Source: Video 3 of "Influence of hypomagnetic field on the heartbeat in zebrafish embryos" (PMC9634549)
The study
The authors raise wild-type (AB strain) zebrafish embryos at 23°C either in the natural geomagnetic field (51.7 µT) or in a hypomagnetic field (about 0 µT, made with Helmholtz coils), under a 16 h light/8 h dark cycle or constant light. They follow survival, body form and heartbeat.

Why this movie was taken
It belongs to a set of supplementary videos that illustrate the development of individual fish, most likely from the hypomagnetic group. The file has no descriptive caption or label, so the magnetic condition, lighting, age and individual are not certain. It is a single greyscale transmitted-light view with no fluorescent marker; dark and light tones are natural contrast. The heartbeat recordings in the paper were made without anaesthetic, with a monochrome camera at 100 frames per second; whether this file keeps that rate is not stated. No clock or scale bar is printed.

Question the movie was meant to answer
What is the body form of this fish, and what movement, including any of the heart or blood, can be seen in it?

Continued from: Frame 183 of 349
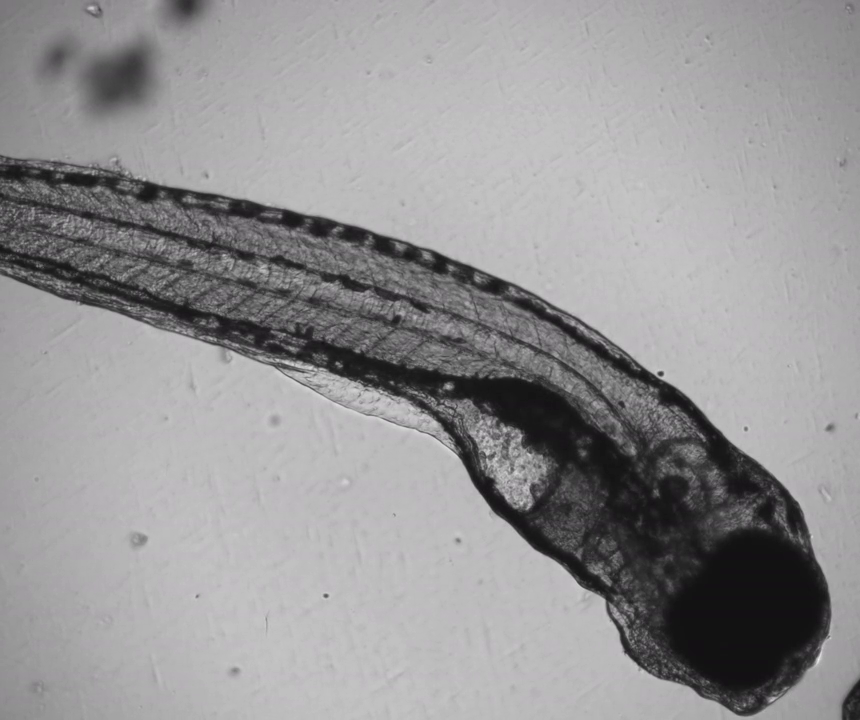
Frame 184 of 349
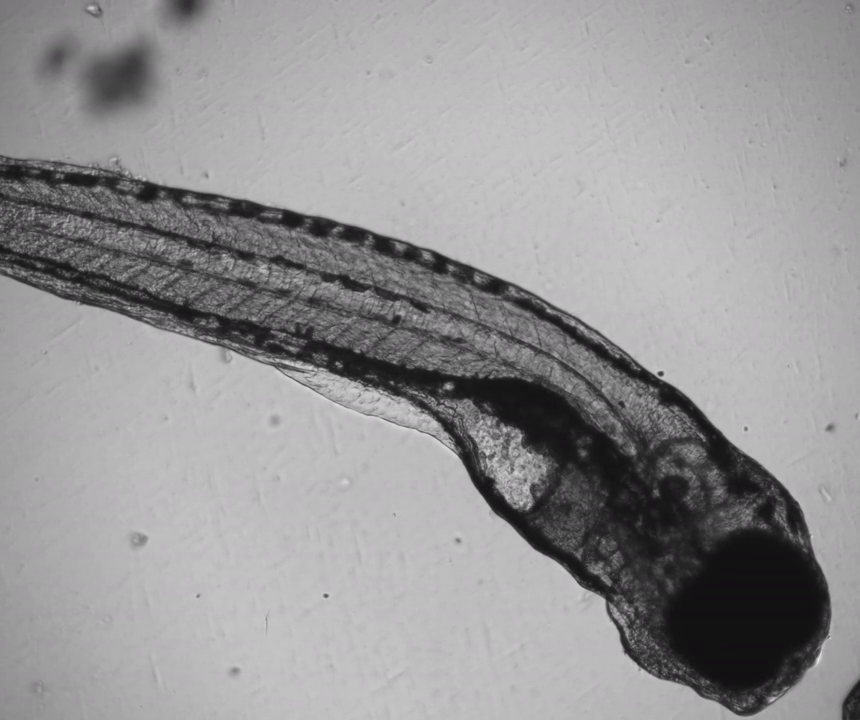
The larva's blood moves measurably even in this single frame step. The cell texture in the dorsal aorta advances tailward by about a ninth of a muscle block, so flow is still fast, at about 11 blocks per second if the file keeps the paper's recording rate, just after the arterial peak.

Between liver and throat, the heart's facets and dark curved border differ by no more than frame-to-frame flicker. One step is about 0.01 s, so a relaxing wall would move only a small part of its stroke. The arterial flow shows that this apparent stillness is only a moment within a beat.

The axial muscle stays at rest and the ventral bend is unchanged.

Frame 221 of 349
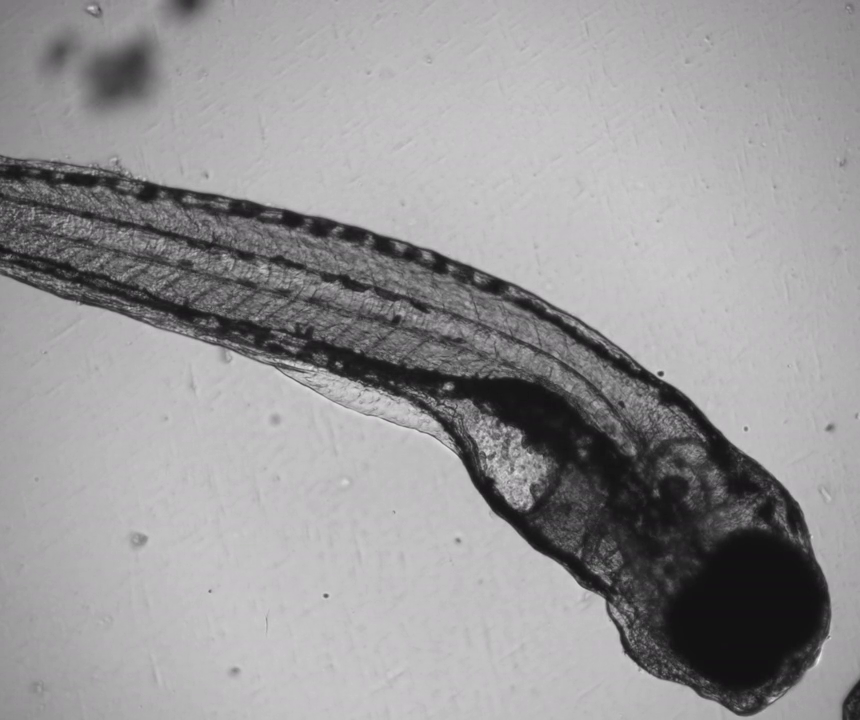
The heart relaxes, fills and starts another contraction while the axial muscle stays at rest for about 0.37 s at the paper's recording rate. Blood in the dorsal aorta slows from about 11 muscle blocks per second to under 5 near frame 212, then speeds up to 11 again by the end. Between liver and throat, the facets stay loose until about frame 213 and then become compact, just before the arterial upstroke near frame 217. That upstroke comes about 46 frames after the one before, so the rhythm remains regular.

Flow differs between vessels. The ventral trunk vein carries cells headward more slowly than the aorta carries them tailward. Single cells in thin vessels crossing the notochord creep ventrally, probably through intersegmental vessels that drain into that vein.

The muscle block boundaries and melanophores keep their positions, so not even a weak twitch passes along the body. The unchanged ventral bend still fits a fixed curvature, though a quiet fish holding a posture would look the same over so short a time.

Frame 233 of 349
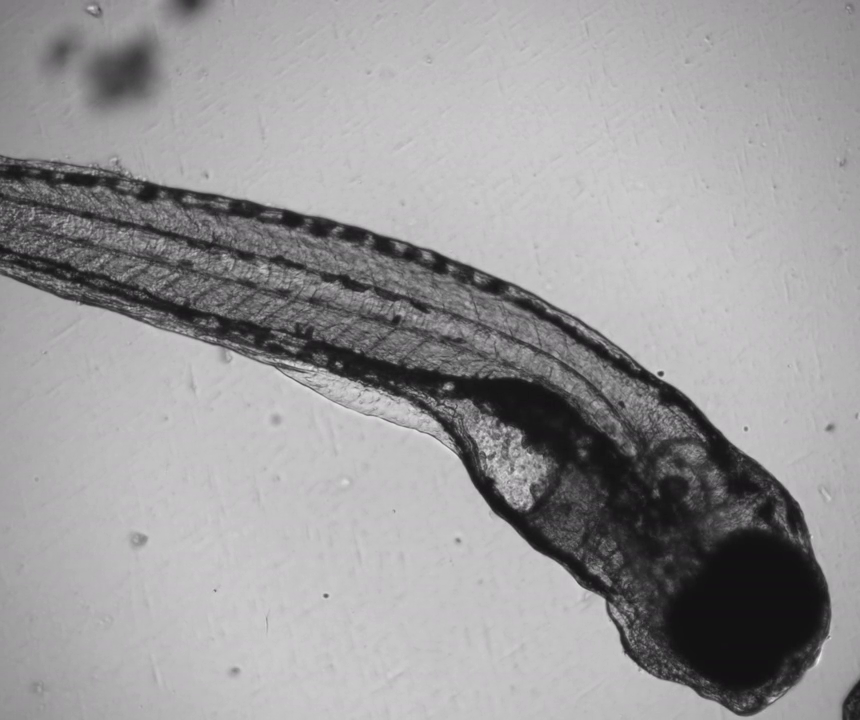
The heart passes from contraction to relaxation. For roughly the first third of the interval, its pale facets, between liver and throat, stay compact beneath a dark curved border facing the liver. The border then becomes less distinct and the facets look paler and more spread out to the end. The liver, belly pocket and ear hold their positions, so this is a chamber relaxing and not body movement.

The aorta shows which phase this is. Tailward flow beneath the notochord peaks near frame 224, at about 14 muscle blocks per second at the paper's recording rate, while the heart is still compact. It then declines as the facets open. The compact state is therefore ventricular systole and the loose state the start of refilling, a distinction the heart's own appearance could not settle.

The whole field brightens slowly at the same time, which adds a little to the paler look. The axial muscle stays at rest.

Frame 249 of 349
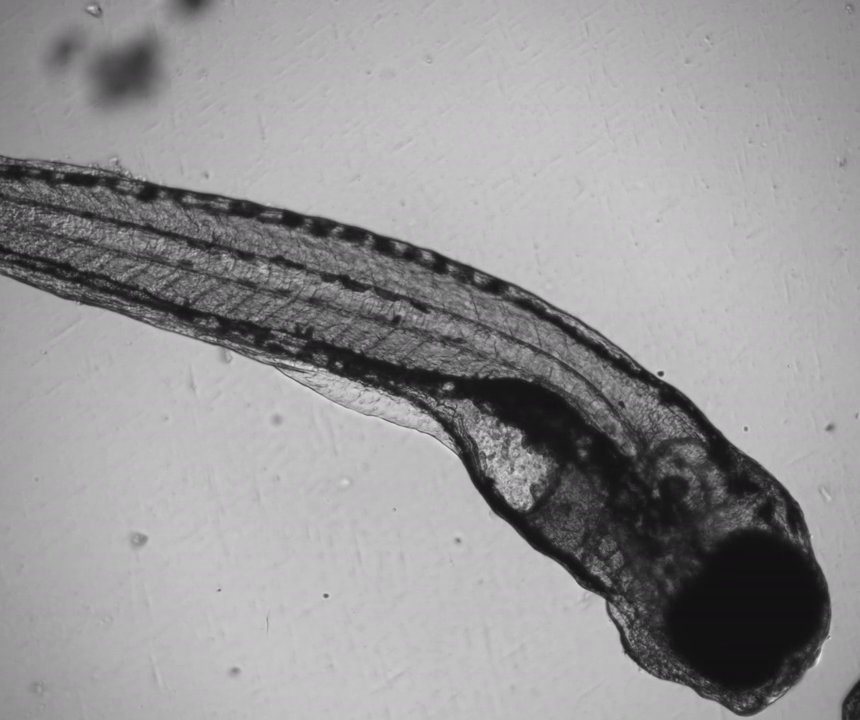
The heart is refilling, and the aorta runs down between beats. Blood beneath the notochord keeps moving tailward but halves its speed, from about 10 to 5 muscle blocks per second at the paper's recording rate, with no new pulse. The ventral trunk vein meanwhile carries cells headward at close to its fastest, supplying the relaxed heart.

Between liver and throat, the pale facets stay loose and spread out, and no contraction occurs. Their slight dimming toward the end is shared by the whole field, so it does not report blood entering the chamber or a wall thickening.

At the paper's recording rate, 16 frame steps last about 0.16 s, roughly a third of one beat. The liver, the belly pocket and the ear hold their positions, as does the ventral bend, so the axial muscle remains at rest.

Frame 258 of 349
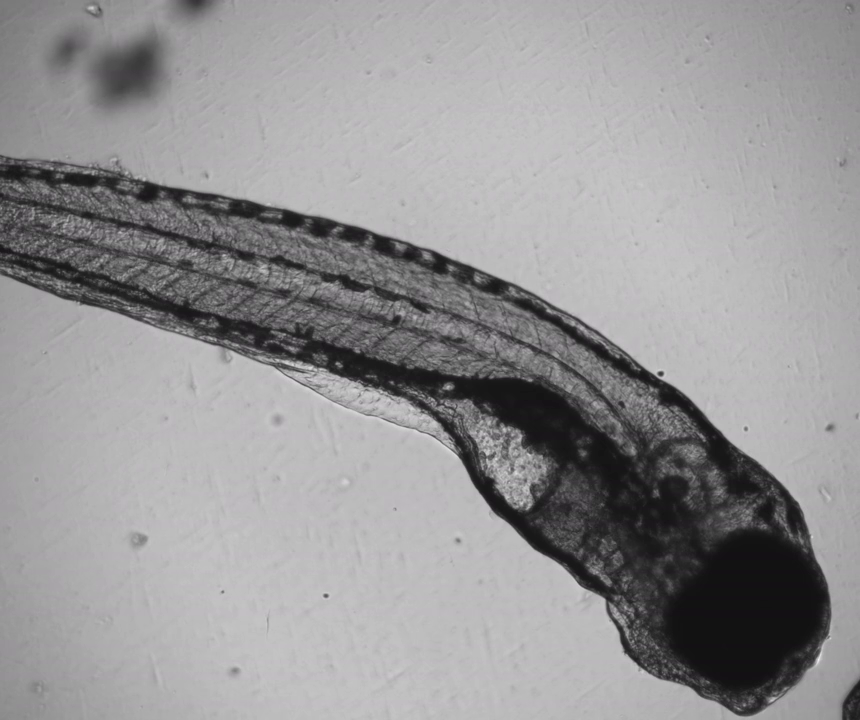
The heart begins its next beat on the side facing the liver. The facets next to the liver shift over the second half of the interval, while the dorsal aorta still runs slowly and steadily, at about 5 muscle blocks per second at the paper's recording rate. No arterial pulse has started, so this is probably the atrium contracting and topping up the ventricle, not the ventricle ejecting.

The ventral trunk vein supports that reading. Its headward flow falls to about a third of its speed at frame 249. A contracting atrium briefly stops receiving blood, so the veins behind it would slow just then. I still infer the chamber from its place and timing, since its wall cannot be outlined.

The dimming early in the interval is shared by the whole field. The liver, belly pocket and ear hold their positions, and the axial muscle stays at rest.

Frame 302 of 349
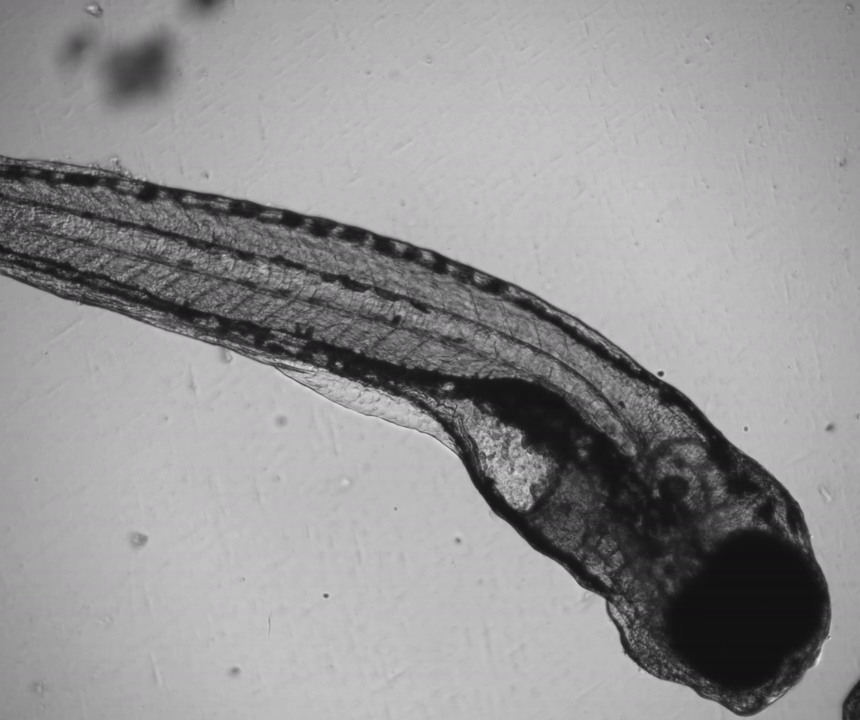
The heart completes nearly one whole beat while the axial muscle stays at rest. Between liver and throat, it contracts soon after the interval begins, is compact from about frame 263 to 270 and then relaxes into a long pause that lasts to the end. The dorsal aorta follows. Tailward flow rises from about 4 to 11 muscle blocks per second by frame 270, then declines to about 3, taking the paper's recording rate. In this one beat the blood advances about three muscle blocks.

The arterial upstroke, near frame 263, comes about 46 frames after the one before it. That is 0.46 s, or about 130 beats per minute, the same spacing as in the earlier beats, so there is no sign of a dropped or extra contraction.

Along the trunk, the muscle blocks, notochord and melanophore stripes hold their positions, so no twitch occurs.

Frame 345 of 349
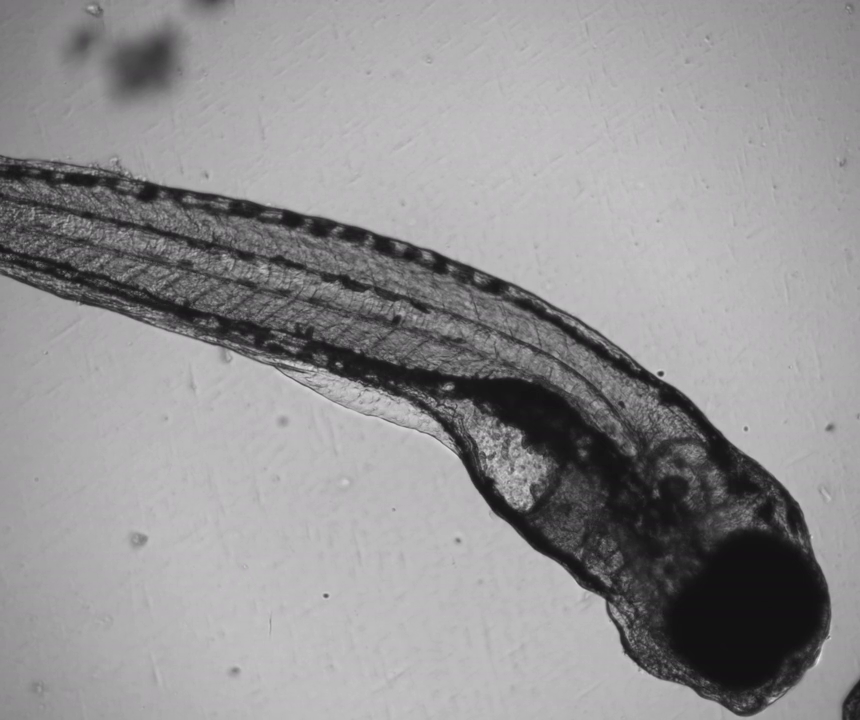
The heart makes its seventh contraction of the movie. Between liver and throat, it is compact from about frame 309 to 315 and relaxed by the early 320s. Blood in the dorsal aorta speeds up from about 3 to 13 muscle blocks per second by frame 313 at the paper's recording rate, and falls to about 5 to 6 by the end. The upstroke is again about 46 frames after the last. Across all seven contractions the spacing stays within 45 to 47 frames, so this larva's heart keeps a steady rhythm close to 130 beats per minute, without visible pauses or irregular beats.

The axial muscle stays at rest for about 3.4 s in all. The muscle block boundaries, notochord edges and melanophore stripes hold their positions, and the ventral bend of the head and front trunk never relaxes. A bend this constant makes a fixed curvature more likely than an actively held posture, although a quiet fish could still hold one for seconds, and its cause can't be read from the movie.

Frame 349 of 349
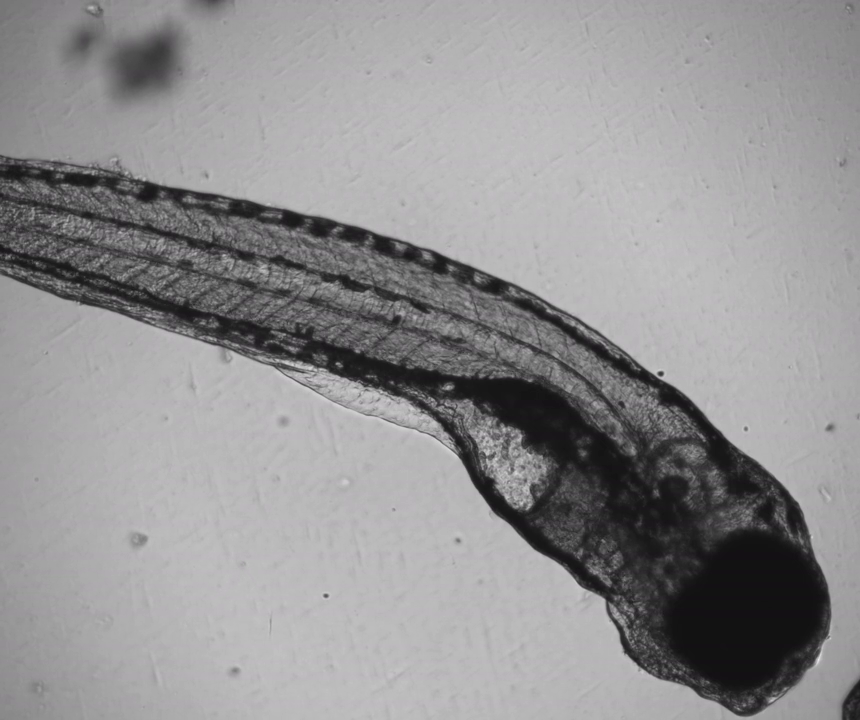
The larva ends the movie with its body at rest and its blood still moving. Over these last four frame steps, about 0.04 s at the paper's recording rate, blood in the dorsal aorta advances tailward by roughly a quarter of a muscle block. The side of the heart facing the liver starts to shift, probably the atrium opening the next beat, while no new arterial pulse is yet clear.

The movie therefore answers both parts of the question. The fish has well-formed muscle blocks and a continuous notochord, but its head and front trunk bend ventrally and no inflated swim bladder can be made out, though pigment over the gut could hide a small one. No swimming occurs, yet the heart beats regularly and drives pulsed flow tailward in the aorta and a return headward in the trunk vein. The bent body therefore still has a working circulation. Neither the bend nor the heart rate can be tied to the magnetic field, because this fish's treatment and age are unknown.

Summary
This hatched zebrafish larva has pigmented eyes, a partitioning ear, a notochord flanked by chevron muscle blocks, and stripes of melanophores. In larval zebrafish, the heart beneath the throat pumps blood through the gill arches into the dorsal aorta, and veins return it. Axial muscle bends the trunk against the notochord for swimming, usually in short bouts.

Over 349 frames, about 3.5 s if the file keeps the paper's 100 frames per second, the axial muscle stays at rest and the head and front trunk remain bent ventrally. The heart, between liver and throat, contracts seven times, near frames 36, 83, 128, 174, 220, 266 and 312 (0.36, 0.83, 1.28, 1.74, 2.2, 2.66 and 3.12 s). The beats are 45 to 47 frames apart, or about 130 per minute. Each contraction sends a pulse tailward along the dorsal aorta, where blood speeds up from roughly 2 to 5 muscle blocks per second to 10 to 14, then slows without clear reversal. In the ventral trunk vein, blood returns headward more slowly and more evenly. Single cells creep ventrally in thin vessels crossing the notochord. Slow brightening and dimming of the whole field accounts for some tone changes in the heart and is not part of the beat.

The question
The movie answers it. Body form is clear in frames 1, 75, 164, 233 and 349: the muscle blocks and notochord look continuous in the part of the body in view, but the head and front trunk bend ventrally. No inflated swim bladder is evident, though pigment could hide one, and no gross pericardial swelling shows.

No swimming or twitching occurs, but heartbeat and blood flow are both present. The heart's walls are hard to outline, so the case rests on its repeated compact and loose states, on the arterial upstroke that accompanies each compact state, and on blood texture moving in opposite directions in aorta and vein. Early frames are heavily compressed, so details before about frame 20 are less certain. The rate assumes the paper's frame rate. Zebrafish embryos at 28°C average nearly 200 beats per minute and slow as the water cools (PMC7005164), so about 130 at 23°C is reasonable. Treatment and age are unknown, so no magnetic effect on body form or rhythm can be inferred.

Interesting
Headward flow in the trunk vein dips just before each arterial upstroke, when the liver-facing side of the heart moves. The atrium probably contracts then and briefly stops receiving blood. The timing is clear on average, but the chamber is inferred. Filming a larva with labelled heart muscle and blood cells would test it.

The larva combines a ventral bend with no evident swim bladder, yet its circulation works. Larvae inflate the bladder by swimming to the surface and taking in air (PMC10281257), so a bent body might prevent inflation, or the fish could simply be too young. I am confident of the bend and unsure about the bladder. Imaging staged siblings from both sides, before and after inflation, and giving them access to the surface, would separate these.

A cluster of small rounded bodies stays attached to the dorsal skin of the trunk in every frame shown. They could be shedding epidermal cells, microbes or stuck debris. Their presence is fairly certain and their nature is not. Washing the fish, then imaging with nuclear, membrane and bacterial stains, would distinguish these.

